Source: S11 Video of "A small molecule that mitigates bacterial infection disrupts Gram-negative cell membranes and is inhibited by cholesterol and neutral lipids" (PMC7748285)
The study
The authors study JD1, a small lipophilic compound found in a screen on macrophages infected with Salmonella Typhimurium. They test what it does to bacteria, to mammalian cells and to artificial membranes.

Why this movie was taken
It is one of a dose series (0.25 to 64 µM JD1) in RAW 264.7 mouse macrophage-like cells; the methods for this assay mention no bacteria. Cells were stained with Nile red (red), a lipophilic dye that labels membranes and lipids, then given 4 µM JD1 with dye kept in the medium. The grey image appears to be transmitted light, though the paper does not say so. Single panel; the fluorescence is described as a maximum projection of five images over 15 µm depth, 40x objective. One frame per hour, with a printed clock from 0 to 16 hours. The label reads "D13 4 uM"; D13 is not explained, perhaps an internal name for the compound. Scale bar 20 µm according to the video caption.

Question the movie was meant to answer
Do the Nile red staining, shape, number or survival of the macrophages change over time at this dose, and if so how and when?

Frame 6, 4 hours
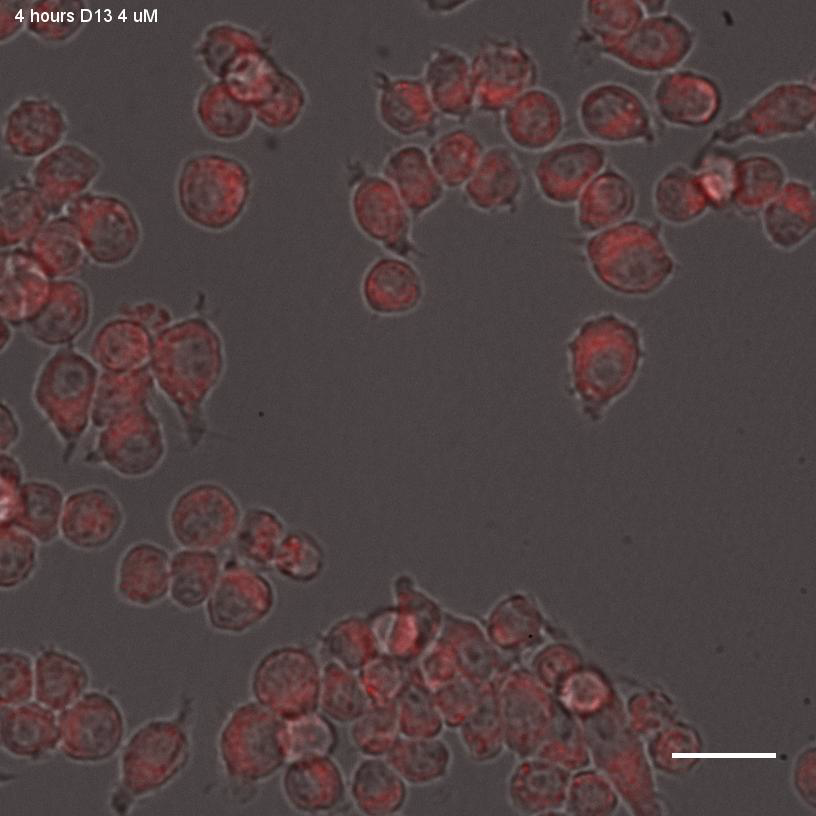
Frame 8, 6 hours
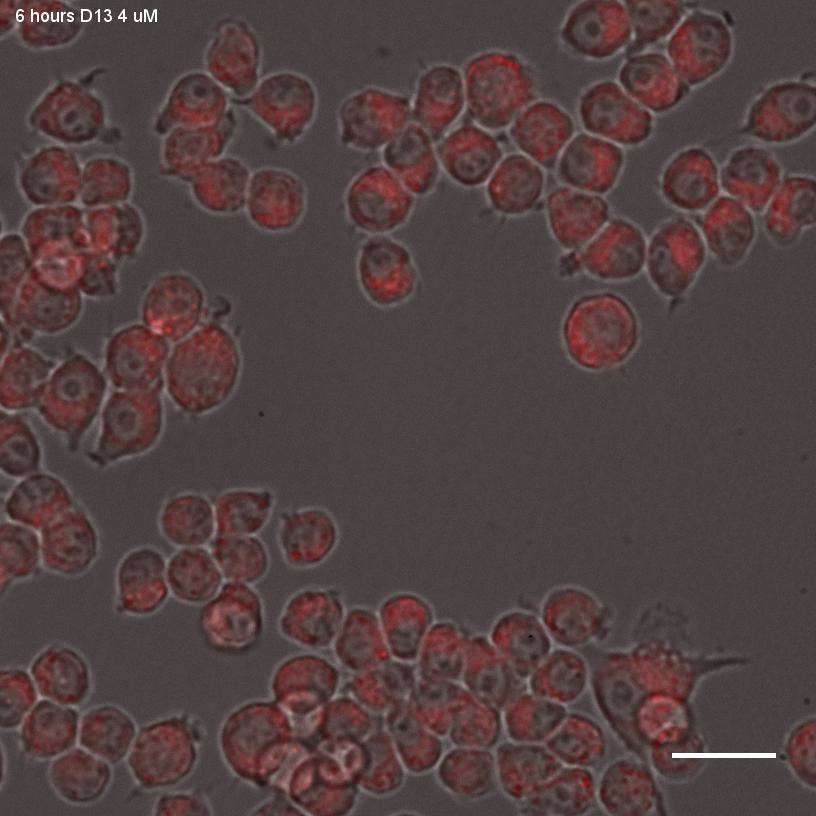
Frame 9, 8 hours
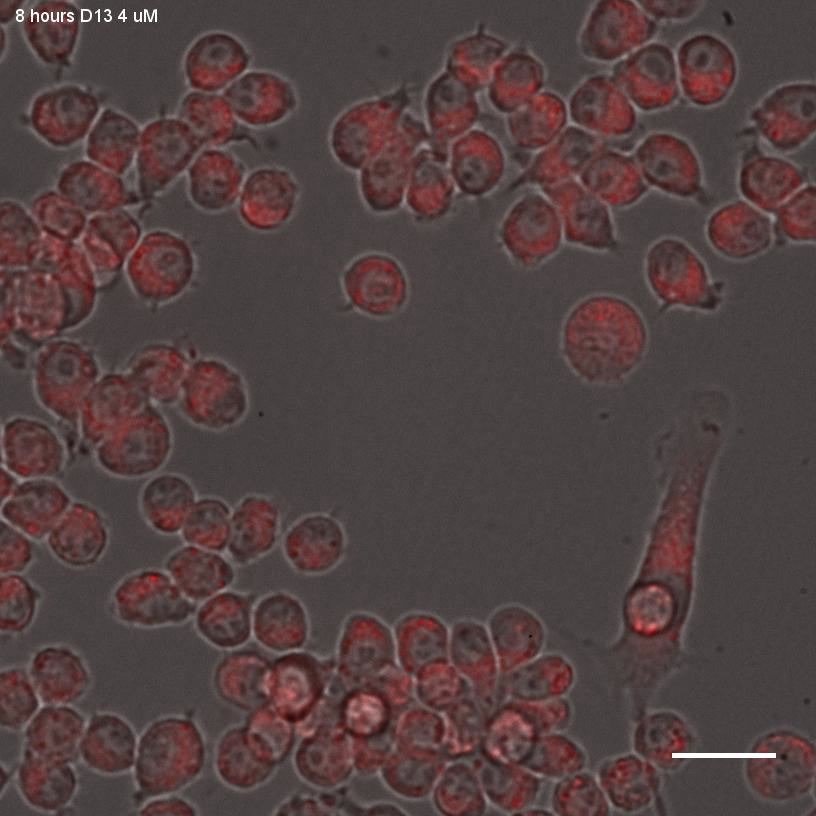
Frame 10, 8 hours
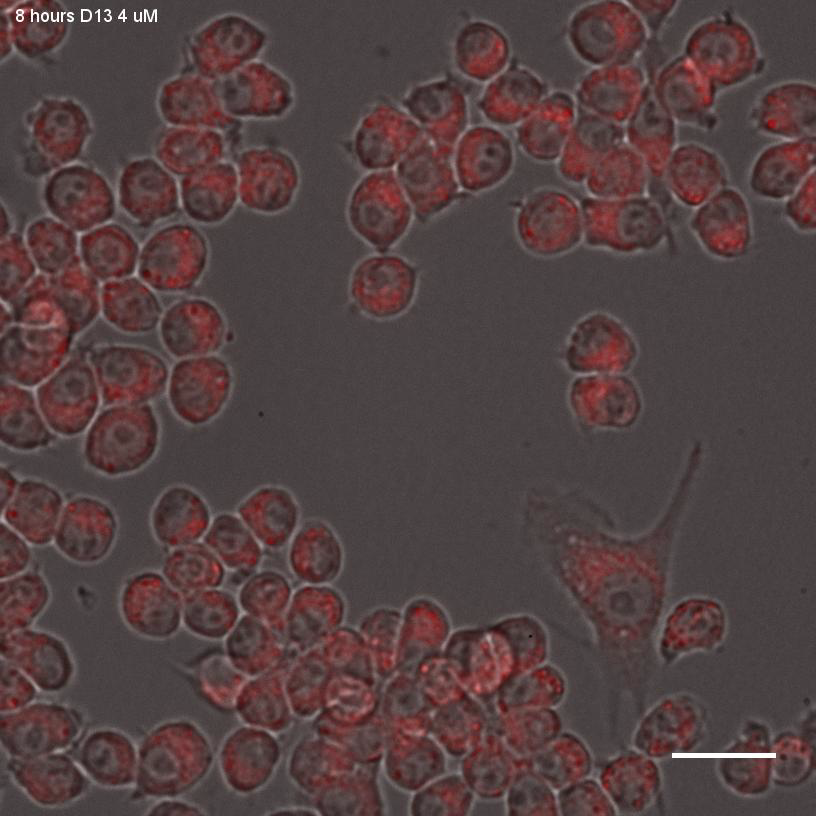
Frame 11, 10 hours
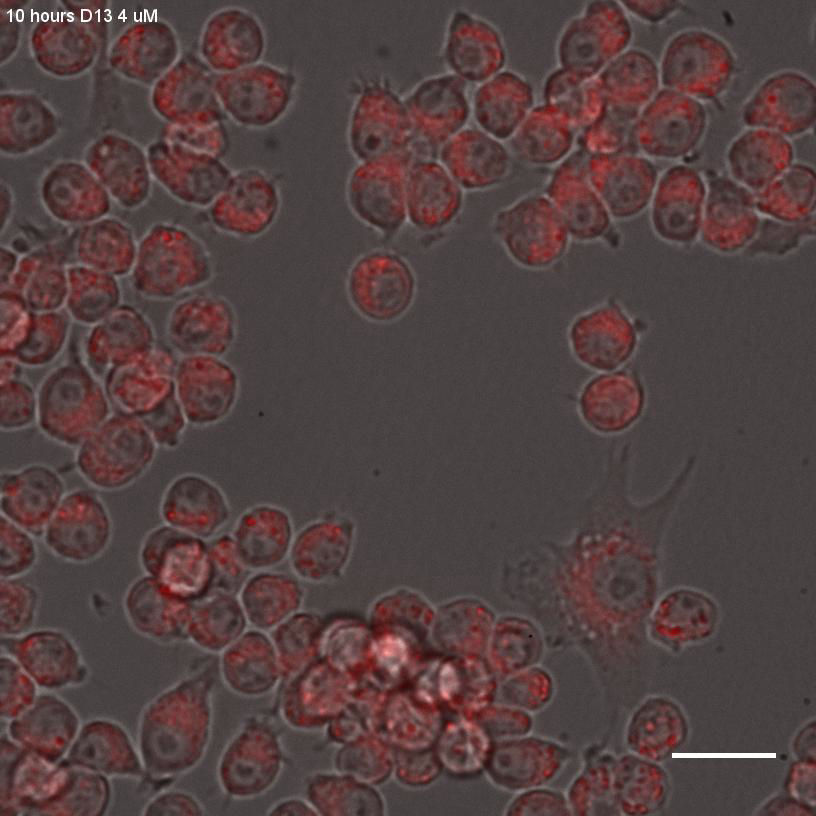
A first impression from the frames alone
Nile red changes from diffuse to punctate in healthy-looking cells after a lag of several hours. Seen: staining is diffuse at the start, spots multiply from about 6 hours, and many cells are punctate from 10 hours on, while the same cells crawl and divide. From the notes: spots are nearly absent at 0.25-0.5 µM and about twice as dense at 8 µM. Mean staining only returns to its starting level, so dye or lipid appears to be reorganised rather than simply gained. Established: Nile red can report neutral lipid droplets and polar lipids, including lysosomal phospholipid. Inference: sub-toxic JD1 drives lipid into droplets or endolysosomes. The lag argues against instant partitioning of the dye and for a cellular response such as droplet synthesis, autophagy of damaged membrane or phospholipidosis. Slow JD1 accumulation, or JD1-dye aggregates taken up by endocytosis, could look the same.

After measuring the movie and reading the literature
Drug turns even lipid-dye staining into spots
Over several hours in 4 µM of the compound JD1, a lipid dye gathers into bright spots inside more than half of the living mouse macrophages in this field, an effect the source paper already reports.

What could not be tested comes first. There is one field per dose, no DMSO movie with Nile red, and no marker for lysosomes, phospholipid or droplets. The change can be measured; its cause cannot.

Macrophages given 4 µM JD1 begin with a soft perinuclear Nile red haze. Part of that stain then gathers into discrete bright bodies. Cell-like objects with three or more spots go from 9/63 at frame 3 to 48/60 at frame 11 and 33/58 at frame 16, so the share peaks near 10 h and eases. Spot density per cell area triples over the same period, rising from about 4-5 h, and the share of dye signal in spots goes from under 2% to 9%. At 8 µM the change is stronger (12/43 to 49/54). At 2 µM it is weak and depends on the measure. At 0.25 to 1 µM there is no sustained rise, although faint spots would often be missed. The 4 µM rise survives removal of the heap of rounded cells and scoring against local brightness.

Three details in the first reading need correcting. The brightest spots sit in compact cells rather than flat ones. Total stain is not merely restored: every dose loses dye in the first hour, after which 4 and 8 µM gain while 0.25 µM keeps falling. And the one division I followed involved a cell that was still mostly diffuse, so division of strongly punctate cells is not shown by me.

The source paper already reports the effect: Nile red puncta accumulated with dose and time and grew, in cells alive and dividing at up to 8 µM. Fig 7A arrows puncta at 8 and 16 h in 8 µM, with none evident in DMSO. The text says all concentrations; the low-dose fields I counted do not show it.

The authors call the spots fluid lipid. JD1's drawn structure, a basic piperidine on a bulky hydrophobic group, suggests instead a drug that is trapped in lysosomes and makes them store phospholipid, as related screen hits are trapped and other drugs of that class do in macrophages. I give this about 0.4, lipid droplets 0.3, and dye aggregates or fluid patches less. Bacterial puncta form within minutes (Fig 6), which weakly argues against the same process here, since dose and cell differ. Co-staining with a lysosome dye, LipidTOX and BODIPY 493/503 would decide. As an observation this is known; only the lysosomal reading would be new, and it is an untested inference.

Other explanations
Neutral lipid droplets (about 0.3). For: Nile red stains them; spots bright and round; RAW cells form droplets with an unrelated drug. Against: JD1's amine gives no special reason; no droplet marker.
More fluid membrane regions, the authors' reading (about 0.1 alone). For: JD1 fluidises bacterial membranes and damages liposomes. Against: bacterial puncta are visible by 4-5 min (Fig 6; 5 min in S. aureus), here hours; however that compares 14 µM on bacteria with 4 µM on macrophages, so it is weak evidence.
Endocytosed JD1-dye aggregates (about 0.15). For: stated LogP 12.5, dye kept in medium, and two faint red specks lie outside cells at 2 µM. Against: none evident at 4 µM. My automatic cell-free speck count gave 0 in all frames, but also missed those visible 2 µM specks, so it is uninformative.
Focus, bleaching, display or crowding (about 0.05). Against: same background level, opposite trends at 0.25 and 8 µM, unchanged without the mound. For: transmitted-light texture also rose at 4 and 8 µM (6.0 to 8.7; 6.9 to 9.4) more than at 0.25 µM (6.1 to 6.8).

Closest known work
Nearest: PMC7748285 (opened, the source): same observation, same movies, read as fluid lipid. Left as new: only the cell and spot counts, the weak or absent effect at 2 µM and below in these fields, and an untested lysosomal reading.
PMC8510524 (opened): JD1 gives Nile red puncta in S. aureus, 30-fold over DMSO within 5 min; bacteria.
PMC9601186 (opened): JAV1/JAV2, amine compounds, trapped in acidic macrophage compartments; other molecules, LysoTracker.
PMC7664898 (opened): amiodarone and chloroquine phospholipidosis in macrophages including RAW264.7, Nile red and LipidTOX; other drugs, end point.
PMC4714490 (opened): YC-1 raises lipid droplets in RAW 264.7 after 24 h.
PMC8501941 (opened): cationic amphiphiles act in cell-based antiviral screens through phospholipidosis; viruses.

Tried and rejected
Rejected: mound as source; repeated frames; simple redistribution at constant total. Failed or uninformative: cell-free speck count, which missed specks visible at 2 µM; red-channel view alone, which mixes in transmitted light; 64 µM folder, listed but not viewable. Not possible: DMSO movie, organelle markers, replicate fields. Narrowed after checking: 'most cells' now carries counts; 'divides while punctate' dropped.

